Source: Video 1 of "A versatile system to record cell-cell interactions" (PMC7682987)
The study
The authors build and test a two-part system, G-baToN, intended to report physical contact between cells. "Sender" cells carry GFP on their outer surface (sGFP); "receiver" cells carry a surface anti-GFP nanobody (αGFP). Cell types are mixed in culture and followed by imaging and flow cytometry.

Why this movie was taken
It is part of the basic, time-resolved description of the system. It films live one sGFP sender and one αGFP receiver in co-culture. Green is GFP, which originates from the sender; red/orange is probably the sender's intracellular tdTomato. The receiver has no marker known to be shown in this movie, so it may be hard to see. The exact lines are not stated for this movie; elsewhere in the same figure, senders are mouse KPT lung cancer cells and receivers are human 293 cells. Single panel, DeltaVision OMX microscope, 60x oil objective, 37°C, one image per minute for 3 h; printed clock 0 to 180 min. No scale bar is visible in the supplied frames.

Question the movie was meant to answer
Where is the GFP signal over time when a sender and a receiver are together, and does its distribution change?

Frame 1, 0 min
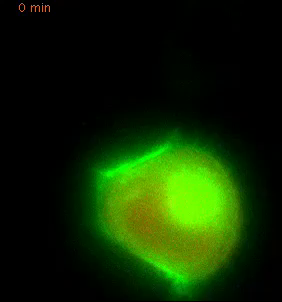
The sender cell makes GFP carried through its secretory pathway to the plasma membrane and displayed outside. Where it touches a receiver, the αGFP nanobody should bind that GFP across the gap between the cells. Because binding is tight and both partners are membrane-anchored, GFP could gather at the contact, and the receiver might then pull some off and internalise it, much as T cells capture CD80 from neighbouring cells with CTLA-4 by trans-endocytosis [PMC9477731]. The movie tests whether GFP redistributes this way, and how fast.

At the start, nearly all detectable GFP belongs to the sender. It lines the cell's margin, most strongly along two straight stretches ending in pointed corners. These may be membrane seen edge-on or folded, edges held taut between adhesions, or early contacts where GFP is already concentrating; one frame cannot separate these. A large, intense GFP mass also sits off-centre inside the cell outline, bright enough to saturate the image. It is probably a secretory or endosomal store, although blur from membrane above or below the focal plane could contribute. The probable tdTomato fills the cell body, supporting its identity as the sender.

A neighbour may already be there. Off one corner of a straight edge lies a very faint, smooth haze, only a few percent as bright as the sender's body. It holds no puncta, so it is more likely a cell's autofluorescence or scattered sender light than transferred GFP. It sets the background that any transfer must exceed.

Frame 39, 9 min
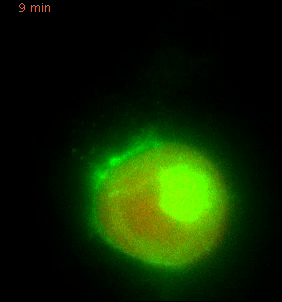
The sender is letting go on one side while keeping its GFP-rich border on the other. Within about 4 min one straight edge loses its bright GFP line and rounds up, its corner thinning to a strand that is gone by 9 min. That looks like a retraction fibre left as adhesion is released, so this edge was probably taut membrane rather than a stable contact.

The other straight edge behaves differently: its GFP stays concentrated, but the smooth line breaks into clumps. From about 5 min, and more clearly at 7 to 9 min, faint GFP specks appear just beyond it, outside the sender's body and off to the side of the smooth haze that was there from the start. Nanobody on a poorly visible receiver could be clustering GFP here and drawing off the first small amounts. Filopodia, retraction remnants or shed vesicles would look similar, so transfer is suggested but not shown.

The haze itself becomes easier to see and borders a dark round area, perhaps the nucleus of an unlabelled cell. Scattered light rises on every side of the sender at the same time, so the brighter haze is not evidence of transfer.

The internal GFP mass becomes sharper-edged and slightly more compact, through reorganisation or a shift in focus as the cell rounds. It shows no clear sign of emptying toward the border.

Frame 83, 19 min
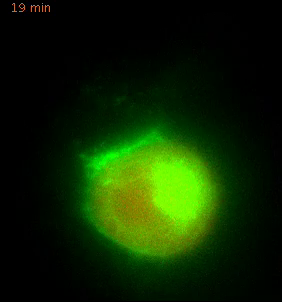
The sender is strengthening its GFP-rich border, and small amounts of GFP now lie well beyond it, as expected if a receiver there is binding and drawing off sGFP. Between about 12 and 17 min the clumps along this edge merge into a more continuous, brighter band, while the rest of the margin stays weakly labelled. Nanobody across the gap could be trapping sGFP as it diffuses in the membrane, though folding or ruffling of this edge would also brighten it.

Faint GFP puncta appear only on this side, reaching about half a sender diameter away by 16 min, and their pattern changes from minute to minute. They carry no visible tdTomato, which fits GFP moving without bulk cytoplasm and probably riding in receiver endosomes. That distance makes short retraction remnants less likely, but long filopodia or shed vesicles remain possible.

The internal GFP mass elongates toward the lower side without obvious depletion, so nothing shows it supplying the border.

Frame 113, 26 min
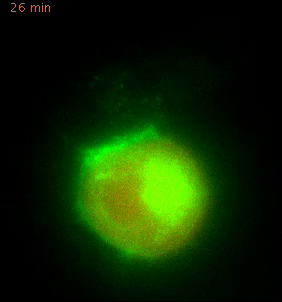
A receiver appears to be accumulating sGFP gradually, while the sender's GFP-rich border holds steady. Beyond that border, the few faint puncta become a looser field of many by 24 to 26 min, still without visible tdTomato. They are spread over a cell-sized area, which fits endosomes or surface clusters on one receiver better than a single filopodium. Vesicles shed by the sender remain possible. They change position too much between minutes to follow inward transport.

The puncta now sit in a weak haze that has grown since the first frames and is stronger than the blur around the sender's free margin, so part of it may be sGFP too. Next to it, the smooth haze present from the start still holds almost no puncta. It may be part of the same neighbour or a second, unlabelled cell that has taken up little, so haze alone is weak evidence for transfer; the puncta are better.

The border neither grows clearly brighter nor fades, so any loss to the receiver is small or is replaced by sGFP diffusing in or newly delivered.

Inside the sender, the GFP mass abuts a rounded, GFP-poor, tdTomato-rich region, probably the nucleus. That placement favours a juxtanuclear Golgi or endosomal store. It is too bright in these images for modest depletion to show.

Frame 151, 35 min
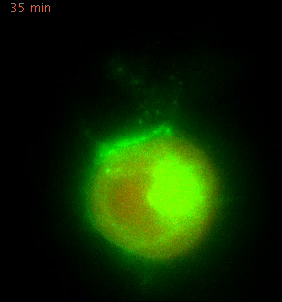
The receiver is probably still taking up sGFP in small packets, now more visibly right beside the sender's border. From about 29 min, and more clearly at 33 to 35 min, discrete GFP puncta sit just beyond this edge, while others gather in a hazy patch about half a sender diameter away. Puncta both near and far fit nanobody-bound GFP being internalised at the contact and carried inward, but no single punctum can be followed across. Several line up outward from one end of the border, where the punctate area meets the smooth haze, so the receiver's own edge or a filopodium may carry some of them.

The sender's GFP-rich border narrows into a straighter line while the rest of the cell stays round. This fits a flattened, adherent interface better than a ruffle, though a small focus shift could also sharpen it.

The juxtanuclear GFP store becomes rounder. Its signal is saturated, so these images cannot show whether it is losing GFP to the border.

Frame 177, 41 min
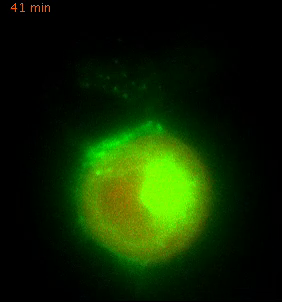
The receiver's sGFP puncta now collect away from the contact, as expected if packets taken up there have moved inward. Through about 39 min puncta still reach almost to the sender's border. By 40 to 41 min that gap is nearly clear, and about a dozen sharper puncta cluster roughly a quarter to half a sender diameter away, still without visible tdTomato. The row extending from one end of the border is also not visible at 41 min, which could be dispersal or a change of focus. No single punctum can be followed inward, so receiver movement or a focus change could produce the same pattern.

The GFP-rich border broadens from a narrow line into a layered band outside the tdTomato-filled body, mostly toward one end. It is also slightly dimmer than at 26 min. The contact may be tilting or spreading, or membrane may be folding; whether some of this GFP already sits on the receiver cannot be resolved. The juxtanuclear store shows no clear loss, though its signal is saturated, so modest depletion would be hidden.

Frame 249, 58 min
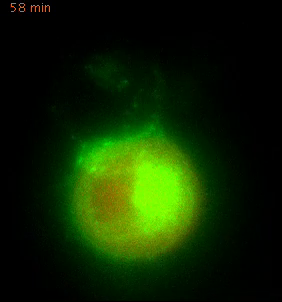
The receiver is probably gathering internalised sGFP into one compartment while more leaves the contact. Through about 49 min its GFP remains mostly scattered puncta; by 52 to 58 min part of it forms a compact, hazy patch on the far side of a dark, GFP-poor area. This would fit late endosomes converging beside the receiver's nucleus, where dynein is known to carry them [PMC7737607], but the dark area is unlabelled and a focus change could blur puncta together.

From about 52 min, GFP bridges the space between contact and patch in two rows. One rises almost straight from a corner of the border, which draws out into a peak, and by 58 min is nearly a continuous line. It runs where the punctate area meets the smooth, puncta-free haze, so it most likely marks the receiver's edge, perhaps pressed against another cell; a membrane tether is also possible. The other, at 54 to 58 min, is an oblique chain of separate puncta between patch and border, as packets in transit would look, although none can be followed along it.

The sender's border loses its sharp line and spreads into a diffuse band with bright clumps. It dims by about a tenth while the free margin does not, as loss of sGFP to the receiver would produce; tilting or remodelling of the contact could do the same. The saturated juxtanuclear store narrows slightly, which reshaping, bleaching or modest depletion could explain.

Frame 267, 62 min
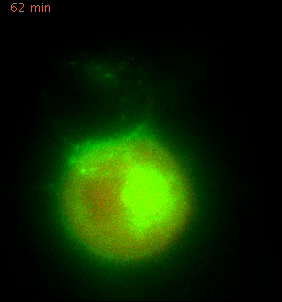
The receiver probably holds its internalised sGFP in a stable region, even as individual packets within it keep rearranging. The hazy patch stays beyond the same GFP-poor area for all 4 min, but its bright puncta change every minute, tightening by 60 to 61 min and loosening again by 62 min. This persistence makes a momentary focus blur less likely and fits a dynamic endosome cluster, though the nucleus beside it remains a guess. Sender, border and patch shift sideways roughly together, so their separation hardly changes; the pair may be attached, or the stage drifted.

At one end of the contact, the sender's peak thins into a taut GFP-rich spike by 60 to 62 min, while the puncta leading away from it become sparser. This suggests membrane held under tension, by a tether or the receiver's edge, rather than a steady stream of packets.

The border keeps its GFP. The juxtanuclear store becomes more angular, which fits reshaping and is not evidence of depletion.

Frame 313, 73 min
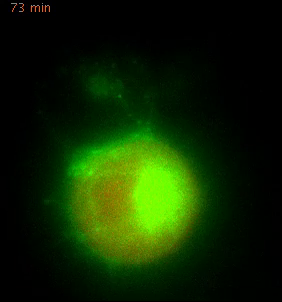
The receiver appears to be consolidating its internalised sGFP while another trail of packets spans the space between the contact and that pool. The patchy, punctate cluster persists and by 71 to 73 min becomes a smoother, rounder patch lying somewhat nearer the sender. This would fit endosomes gathering or fusing into a perinuclear late-endosomal compartment, though defocus could also blend the puncta.

At the contact's corner, the sender's taut spike holds until about 65 min, then shortens into a blunt, diffuse base. Puncta rise from there at 71 min, and by 73 min a loose chain runs from the corner almost to the patch. Similar chains formed at about 35 to 38 and 54 to 57 min and went within minutes, so packets seem to occupy this route repeatedly and briefly. That fits intermittent inward transport, but a chain could also mark a membrane tether or the receiver's edge, and no punctum can be tracked along it.

The border stays GFP-rich and clumped at its other end. Faint GFP tufts appear on the sender's free margin, probably small protrusions or retraction fibres, so not every speck outside it signals transfer. The sender's saturated store rounds up without clear loss.

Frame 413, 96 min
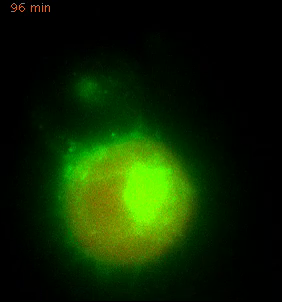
The receiver is probably concentrating internalised sGFP into one compartment, though not steadily. The patch loosens into a faint haze at 80 to 84 min, re-forms from about 88 min, and by 96 min is rounder, more compact and brighter at its centre. This would fit endosomes converging on a perinuclear late-endosomal or lysosomal region. Refocusing could also sharpen it, and the loosening means the consolidation described at 73 min was not lasting.

The chain from the contact's corner is largely gone by 80 min, which argues against a lasting tether there. Puncta now appear intermittently on the opposite side of the GFP-poor area, as an arc from the border's other end at 76 min and near that end at 84 and 96 min. Together with the surrounding haze, they suggest the receiver's outline, with packets leaving from several points along the contact.

The sender's border stays GFP-rich but more diffuse. Its saturated store becomes shorter and angular, so reshaping or modest depletion remains possible.

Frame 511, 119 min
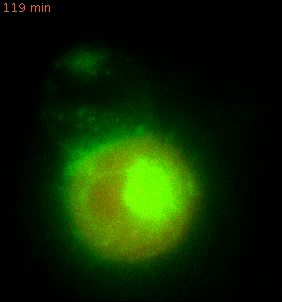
The receiver now appears to hold sGFP in two pools, one beside the contact and one on the far side of its GFP-poor area. From about 107 to 111 min a haze with fine puncta builds up just outside the sender's border, and by 115 to 119 min it is a distinct punctate zone. This fits newly captured sGFP in endosomes near the contact, although a tilting interface or focus change could expose it too.

The far patch dims around 103 to 111 min, then returns broader and brighter, so its compaction at 96 min did not last. The patch and GFP-poor area also move about a fifth of a sender diameter away while the sender stays put. Stage drift cannot explain that; the receiver is probably stretching or shifting its nucleus and endosomes. By 119 min a faint rounded margin encloses both pools, the best evidence yet that they belong to one cell.

The sender's border loses its bright clumps and smooths by 119 min; its saturated store rounds up without visible depletion.

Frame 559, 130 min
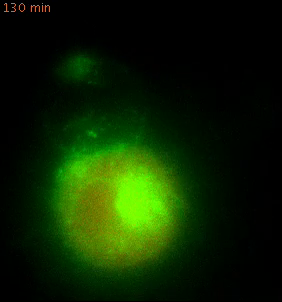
The receiver still holds two sGFP pools, and packets now appear along its side between them. From 121 to 124 min, puncta dot a faint curved margin running from the contact's corner around the GFP-poor area to the far patch, then largely fade by 128 min. This strengthens the case that one cell holds both pools and suggests a peripheral route past a probable nucleus, though no packet can be followed along it.

Beside the contact, many fine puncta give way to fewer, one of them bright and elongated at 130 min. Endosomes may be clustering or fusing there. The far patch tightens at 126 to 128 min, then softens again, so it shows no lasting compaction.

The sender's border stays GFP-rich. Its saturated store shrinks after about 124 min, with a ragged, dimmer side away from the probable nucleus. This is the clearest reduction so far, but the sender also shifts and blurs, so reshaping, defocus or bleaching could explain it as well as depletion.

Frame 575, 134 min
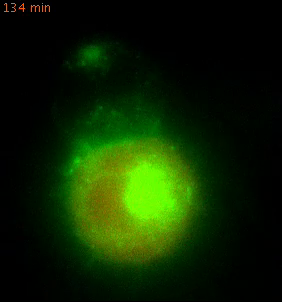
The receiver keeps both sGFP pools, and the packets within each keep regrouping. The far patch, diffuse at 130 min, gains a brighter centre by 133 to 134 min with puncta flanking it, which fits endosomes converging on a compartment there. Similar tightening has reversed before, so it may not last.

Beside the contact, the bright elongated punctum becomes compact at 131 min and is no longer distinct by 132 min, leaving fine puncta in haze. The clustering suggested at 130 min was therefore brief: the endosome may have moved out of focus, or a cluster dispersed. A few faint puncta again mark the receiver's side between the pools at 134 min, consistent with the peripheral route but not showing its direction.

The sender's juxtanuclear store regains a fuller, smoother outline from 131 min, so its reduction at 130 min was probably reshaping or defocus, not depletion. Its contact border stays GFP-rich, with clumps at one end coming and going, while a small GFP streak on the opposite margin probably marks folded membrane.

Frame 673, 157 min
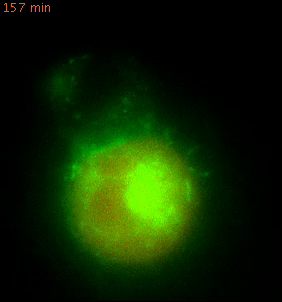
The receiver's interior is probably turning, carrying its far sGFP pool around the GFP-poor area. Mostly by 149 min, the patch swings about a third of a sender diameter from the far side to the flank, ending nearer the sender, which barely moves. This is a turn of very roughly 60 degrees about the receiver's middle. Over the same minutes the GFP-poor area, which had lain parallel to the contact, tilts in the same direction, and the contact-side haze begins to rise on the opposite flank. Pools on both sides moving in one sense favours the nucleus with its surrounding endosomes, or the whole receiver, rotating as a unit. Endosomes at a centrosome being repositioned around a still nucleus would explain the patch but not the tilt as easily.

The patch is compact and bright at 142 to 145 min, then loosens into separate puncta and by 157 min is fainter haze, so consolidation reverses again. Dispersal or defocus could explain the fading, as could degradation or acid quenching in late endosomes, since common GFPs lose fluorescence near pH 6 [PMC6032295]. Puncta beside the contact persist, and others mark the receiver's outer edge.

From about 149 min, the sender shows GFP-rich threads on its free margin next to the contact, probably filopodia or retraction fibres. Its contact border persists; its saturated store becomes narrower and more ragged, without establishing depletion.

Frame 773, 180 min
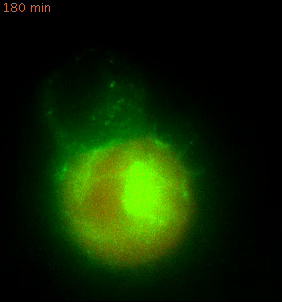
The receiver now holds most of its visible sGFP in one broad region that reaches from the contact toward its far side. The flank patch brightens again at 160 min, so its fading at 157 min was probably defocus or dispersal, not lasting quenching or degradation. It then breaks up, leaving a row of puncta along the receiver's outer edge by 172 min and only a few by 180 min. Meanwhile the contact-side haze extends outward from about 164 min and fills with discrete puncta. The GFP-poor area between them, parallel to the contact at 134 min, now stands as an oval almost at right angles to it. This continues the earlier turn in the same direction and favours rotation of the receiver or its nucleus, with further uptake possible. No packet can be followed between pools.

The sender keeps a contact border brighter than its free margin, but by now both are about a quarter to a third dimmer than at 26 min, while tdTomato has barely changed. Its free-margin threads bend and shorten, as filopodia would. The saturated core of its store is also smaller, by more than a third since 30 to 50 min. Depletion would produce this, but GFP bleaching, reshaping or a focus change could too.

Over 3 h, sGFP has spread from the sender alone into a cell-sized, tdTomato-free neighbour on its contact side, supporting transfer at the contact and probable internalisation.

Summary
The sender displays sGFP on its surface. The receiver's αGFP nanobody should bind it across the contact, and the receiver probably then internalises some. At 0 min, nearly all detectable GFP belongs to the sender: its margin and a bright juxtanuclear mass, perhaps a Golgi or endosomal store. A faint, smooth, puncta-free haze already lies off one corner, probably an unlabelled neighbour or scattered light. By 9 min the sender has rounded up on one side but keeps a GFP-rich border on the other. Faint puncta appear beyond that border from about 5 min, reach about half a sender diameter away by 16 min, and fill a cell-sized area by 24–26 min. From 52–58 min some gather in a hazy patch beyond a GFP-poor area, probably the receiver's nucleus. The patch tightens and loosens repeatedly. A second pool lies beside the contact by 115–119 min, when a faint margin encloses both. The far patch swings to the receiver's flank by 149 min, then disperses, while the GFP-poor area turns the same way. By 180 min, puncta and haze extend outward from the contact. The sender retains its border and store, both reduced.

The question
Yes, the distribution changes: GFP starts on the sender (0 min), appears as puncta in the neighbouring area (35 min), and later occupies a patch and a contact-side zone within a cell-sized outline (62, 130 and 180 min). Puncta clearly beyond the contact rise from almost none to about 10 per image by 50 min and 18 to 19 by 120 min, then change little, with few on the sender's other sides. Most GFP stays with the sender throughout. The movie answers this clearly for where GFP appears, but only partly for how it gets there. The puncta's one-sided position supports transfer at the contact, and their lack of tdTomato argues against bulk transfer of cytoplasm. However, the receiver is unlabelled and there is no receiver without nanobody. Puncta could be followed for 12 min at most, with no net movement away from the border, so nanobody dependence, internalisation and direction of transport remain inferred.

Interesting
1. The receiver's GFP patch moves around the GFP-poor area (134–149 min), and the GFP-poor area then turns from parallel to the contact to nearly perpendicular (by 172–180 min). Both turn in one sense, so the nucleus with its endosomes, or the whole receiver, may be rotating; endosomes following a shifting centrosome is an alternative. Confidence: high for the movement, moderate for rotation. Test: z-stacks with labelled nucleus, centrosome, plasma membrane and Rab7, with and without nocodazole.

2. The sender's border stays brighter than its free margin for 3 h, but between about 30 and 62 min it dims by about a fifth while the free margin dims by less than a tenth. Removal by the receiver faster than resupply would do this, as would tilting of the contact. Later both margins dim, and the saturated core of the store shrinks by more than a third, so bleaching or general sGFP loss may add. Confidence: high for the dimming, low for its cause. Test: unsaturated z-stacks, FRAP at the contact, and a receiver without nanobody.

3. The sender extends GFP-rich threads from its free margin near the contact at about 149–180 min. They may be filopodia probing the neighbour, or retraction fibres. Confidence: moderate that they are protrusions, low for any link to contact. Test: actin labelling and comparison with solitary senders.

